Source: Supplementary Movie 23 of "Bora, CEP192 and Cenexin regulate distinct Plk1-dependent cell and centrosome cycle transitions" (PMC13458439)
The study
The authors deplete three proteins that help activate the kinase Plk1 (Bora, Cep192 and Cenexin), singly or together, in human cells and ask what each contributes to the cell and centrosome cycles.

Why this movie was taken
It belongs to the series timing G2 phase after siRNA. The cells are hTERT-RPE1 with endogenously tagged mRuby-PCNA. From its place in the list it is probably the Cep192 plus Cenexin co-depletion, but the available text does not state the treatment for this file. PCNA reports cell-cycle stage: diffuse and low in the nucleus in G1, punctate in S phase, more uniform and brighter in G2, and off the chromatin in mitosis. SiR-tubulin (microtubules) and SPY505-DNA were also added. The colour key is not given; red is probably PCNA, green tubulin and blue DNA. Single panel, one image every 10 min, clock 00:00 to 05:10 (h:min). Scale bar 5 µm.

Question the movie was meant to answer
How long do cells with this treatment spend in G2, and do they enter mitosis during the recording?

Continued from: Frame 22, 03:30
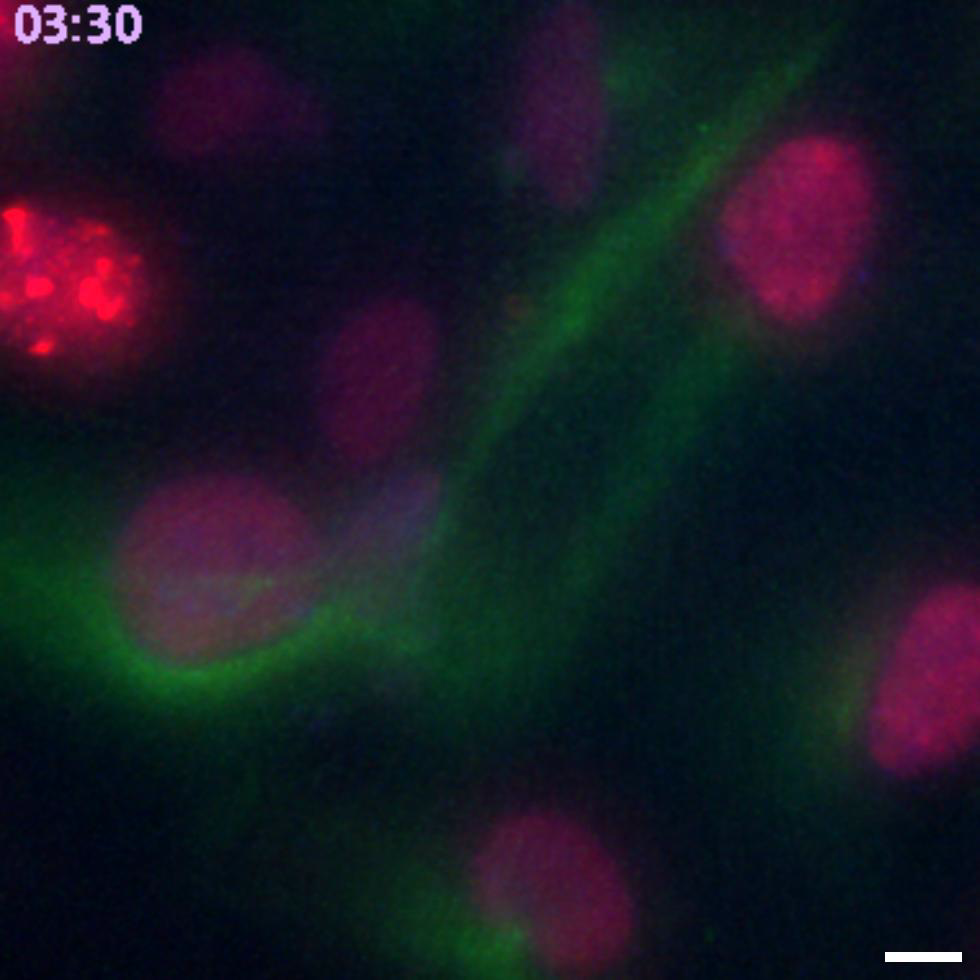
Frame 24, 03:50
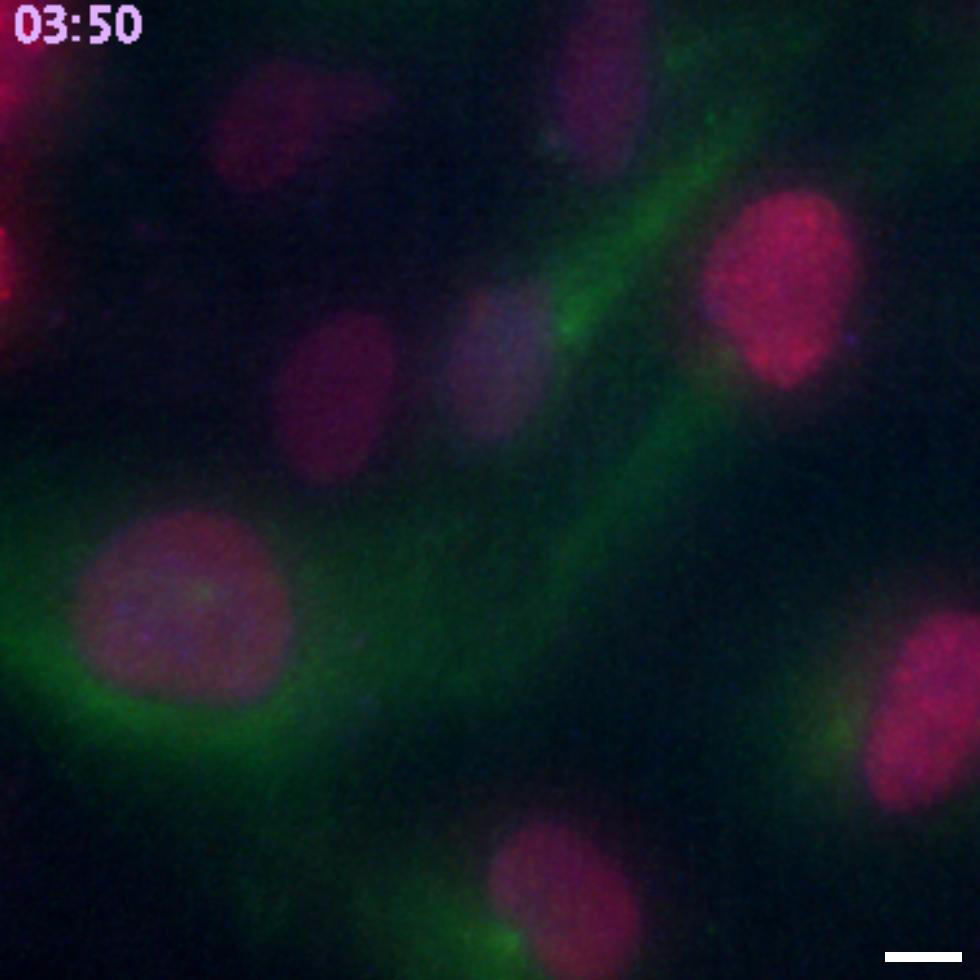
The large nucleus is now 3 h 20 min into G2 and still not entering mitosis: PCNA remains smooth and nuclear, and no spindle forms. It drifts about 3 µm and spreads to a larger outline while the bundle cupping it loosens and broadens. The tubulin strand across it has shrunk to one small dot, possibly the centrosome above or below the nucleus; no separated pair is visible.

The newborn daughter's nucleus is now clear of the G2 cell. It springs about 10 µm toward the long microtubule strand by 03:40, becomes oval, then nearly stops with a tubulin focus, probably its centrosome, at its front. The strand thickens and shortens at both ends, as expected if it is this cell's stretched process. A nucleus held behind an obstacle while its cell pulled ahead, then let go, would explain the abrupt jump. Its area and total PCNA are close to those before the squeeze, so there is no sign of a lasting leak from a ruptured envelope.

The PCNA-rich nucleus has almost left the field with foci still present, so its G2 may go unmeasured.

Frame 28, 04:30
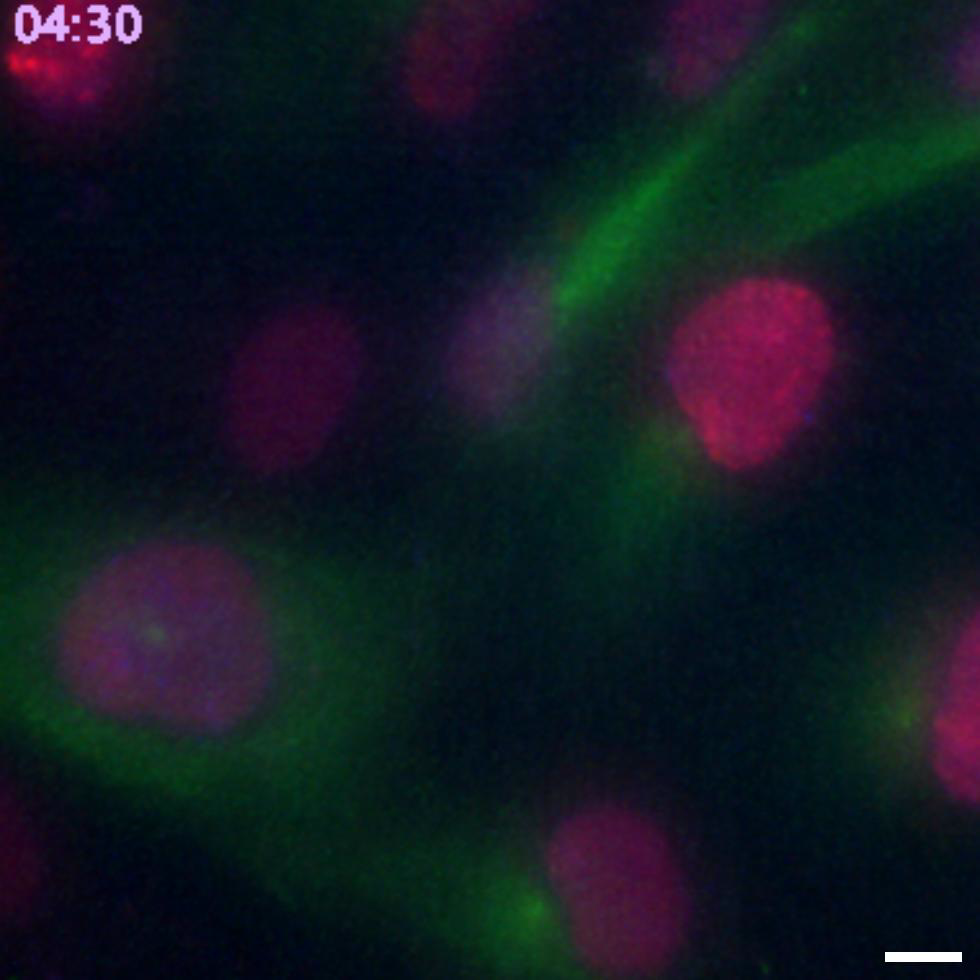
The large nucleus is now 4 h into G2, with PCNA still smooth and nuclear, so mitosis has not begun. Its cell has nearly stopped: the nucleus shifts only about 2 µm in 40 min, after moving more than 3 µm every 10 min early in G2. The bundle under the nucleus fades, the forward tubulin recedes and a broader microtubule halo surrounds the nucleus. This could reflect paused migration or early retraction before mitosis; the cell has not rounded up. The tubulin dot persists and shifts toward the nuclear centre, making a centrosome lying over or under the nucleus more likely. No separated pair is resolved.

The bright nucleus moves about 5 µm, and its trailing-side band shortens into a small patch. Weak PCNA foci stand out at its narrow end from 04:00 to 04:20, and fainter ones persist at 04:30. Its total PCNA is also rising, which in RPE1 cells accompanies the start of S phase (PMC5464964), so it is probably beginning to replicate rather than just changing focus.

An S-phase nucleus with coarse foci comes in at the edge. Its glow was already present beside the PCNA-rich nucleus before that one left, so it is a different cell, and the PCNA-rich cell's G2 was not recorded.

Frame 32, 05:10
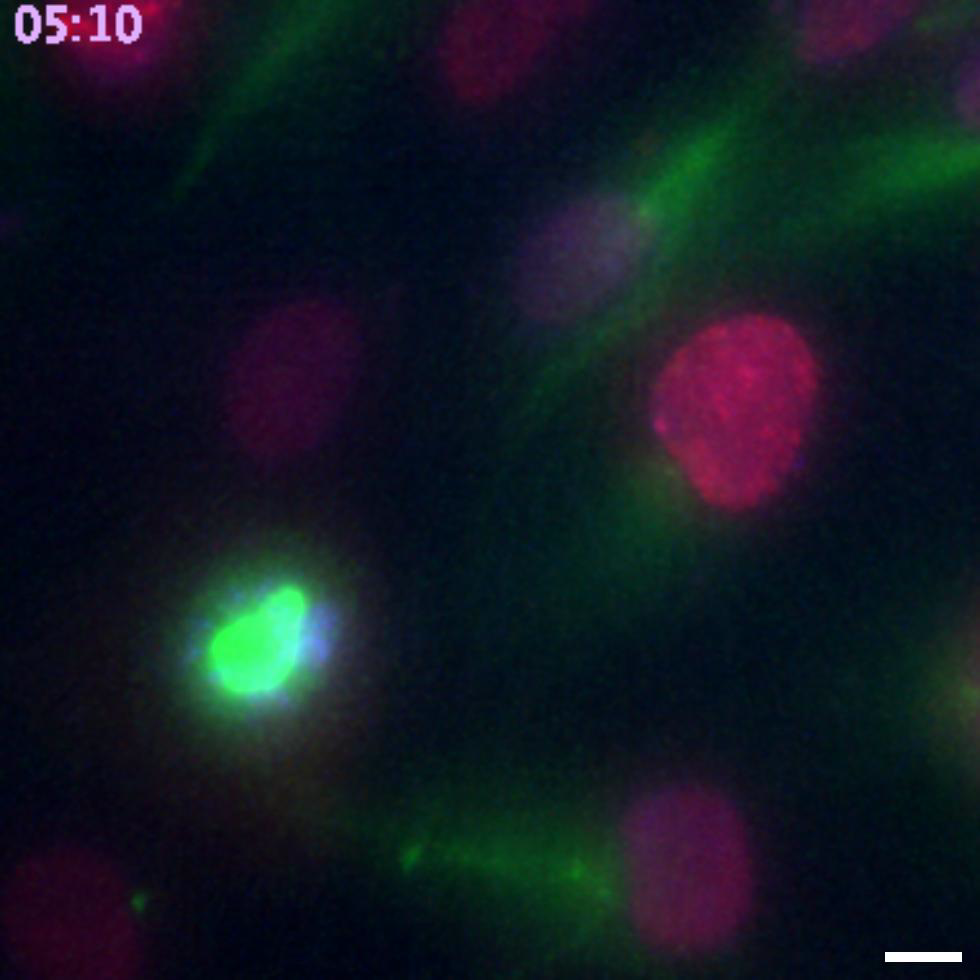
The large cell has now left G2 and entered mitosis, between 4 h 30 min and 4 h 50 min after its last replication foci disappeared. Its nucleus stays sealed through 05:00. At 04:50 one tubulin focus is still all that can be seen, but at 05:00 one sits at the upper nuclear edge and another, about 8 µm away, lies in a fresh notch opposite. These are probably separated centrosomes indenting the envelope, the first evidence for a pair. Within the next 10 min the nuclear PCNA disperses, the spread microtubule array collapses and the cell rounds, with condensed chromosomes in an incomplete ring around an intense tubulin mass, as in prometaphase. Cyclin B–Cdk1 has probably switched on fully. The halo seen at 04:30 may thus have been early retraction. The mass is too bright and compact to tell a bipolar from a monopolar spindle, and the recording ends before segregation.

The bright nucleus keeps weak PCNA foci in every frame while its total PCNA and DNA signals climb, which strengthens S-phase entry.

So this treatment did not block entry here. G2 was perhaps half an hour longer than the roughly 4 h of the siControl cell in Supplementary Movie 8, but one cell of each cannot show a delay.

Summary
PCNA clamps gather at replication forks, so their foci mark S phase. G2 runs from loss of the foci until nuclear envelope breakdown releases PCNA. Plk1 activity helps drive that exit. One large cell completed this interval. Its last faint foci were visible at 00:20 and gone by 00:30. For the next 4.5 h its PCNA stayed smooth and nuclear while the cell first migrated and then, from about 04:00, nearly stopped. A daughter born near 00:40 crawled across it: its process reached the G2 cell by 01:00, its nucleus pressed into the large nucleus's notch from about 02:20, slipped through by 03:30 and sprang clear by 03:40, as the large nucleus rounded up. By 05:00 two tubulin foci, probably separated centrosomes, lay at opposite nuclear edges. By 05:10 PCNA had left the nucleus and the cell had rounded, with condensed chromosomes around intense tubulin, probably through full Cyclin B–Cdk1 activation. A PCNA-rich neighbour remained in S phase until it almost left the field near 03:50. Two other cells completed mitosis in the first hour. A bright nucleus probably entered S phase late in the recording.

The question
The movie answers partly. One cell was followed through all of G2: foci were faint at 00:20 and absent at 00:30, and the envelope was intact at 05:00 but broken by 05:10. With 10 min sampling, G2 lasted between 4 h 30 min and 4 h 50 min, and the cell entered mitosis, so the treatment did not block entry here. Scored the same way, the siControl cell in Supplementary Movie 8 took between 3 h 50 min and 4 h 10 min, and the siCep192 cell in Movie 20 about 3.5 h. This cell's G2 is thus slightly longer than either, but single cells cannot show whether the difference exceeds ordinary variation, and treatment and depletion are unconfirmed for this file. The two early dividing cells had no recorded G2, and recording stops before this mitosis can be judged complete.

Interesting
1. Two tubulin foci were recognised only at 05:00, in the last frame before envelope breakdown; at 04:50 only one could be seen. In the siControl cell (Movie 8) foci already lay on opposite sides of the nucleus two frames before its breakdown, and in the siCep192 cell (Movie 20) one frame before. The difference from control is a single 10 min interval, so late separation is only a guess. Tagged centrin, z-stacks and 1–2 min imaging of many cells would test it.

2. At 05:10 condensed chromosomes form an incomplete ring around a compact, saturated tubulin mass, whereas the siControl spindle was already an elongated rod in its first mitotic frame. The siCep192 cell was also compact at first. This could be a normal early spindle seen end-on, or a poorly bipolar one. Longer confocal imaging with pole markers, then a Cep192 or Cenexin rescue, would distinguish them.

3. A newborn G1 cell squeezed its nucleus past a G2 nucleus. Its outline shrank to about half at the crossing and recovered afterward with similar total PCNA, while the large nucleus was notched and then rounded. The passage is clear in the DNA signal; whether the daughter or the G2 cell's own microtubules made the notch is not, since a shallow dent preceded contact. Lamin and membrane markers with z-stacks would show which cell lies on top and what presses on what, and control cells would show whether crowding of this kind affects G2 timing.

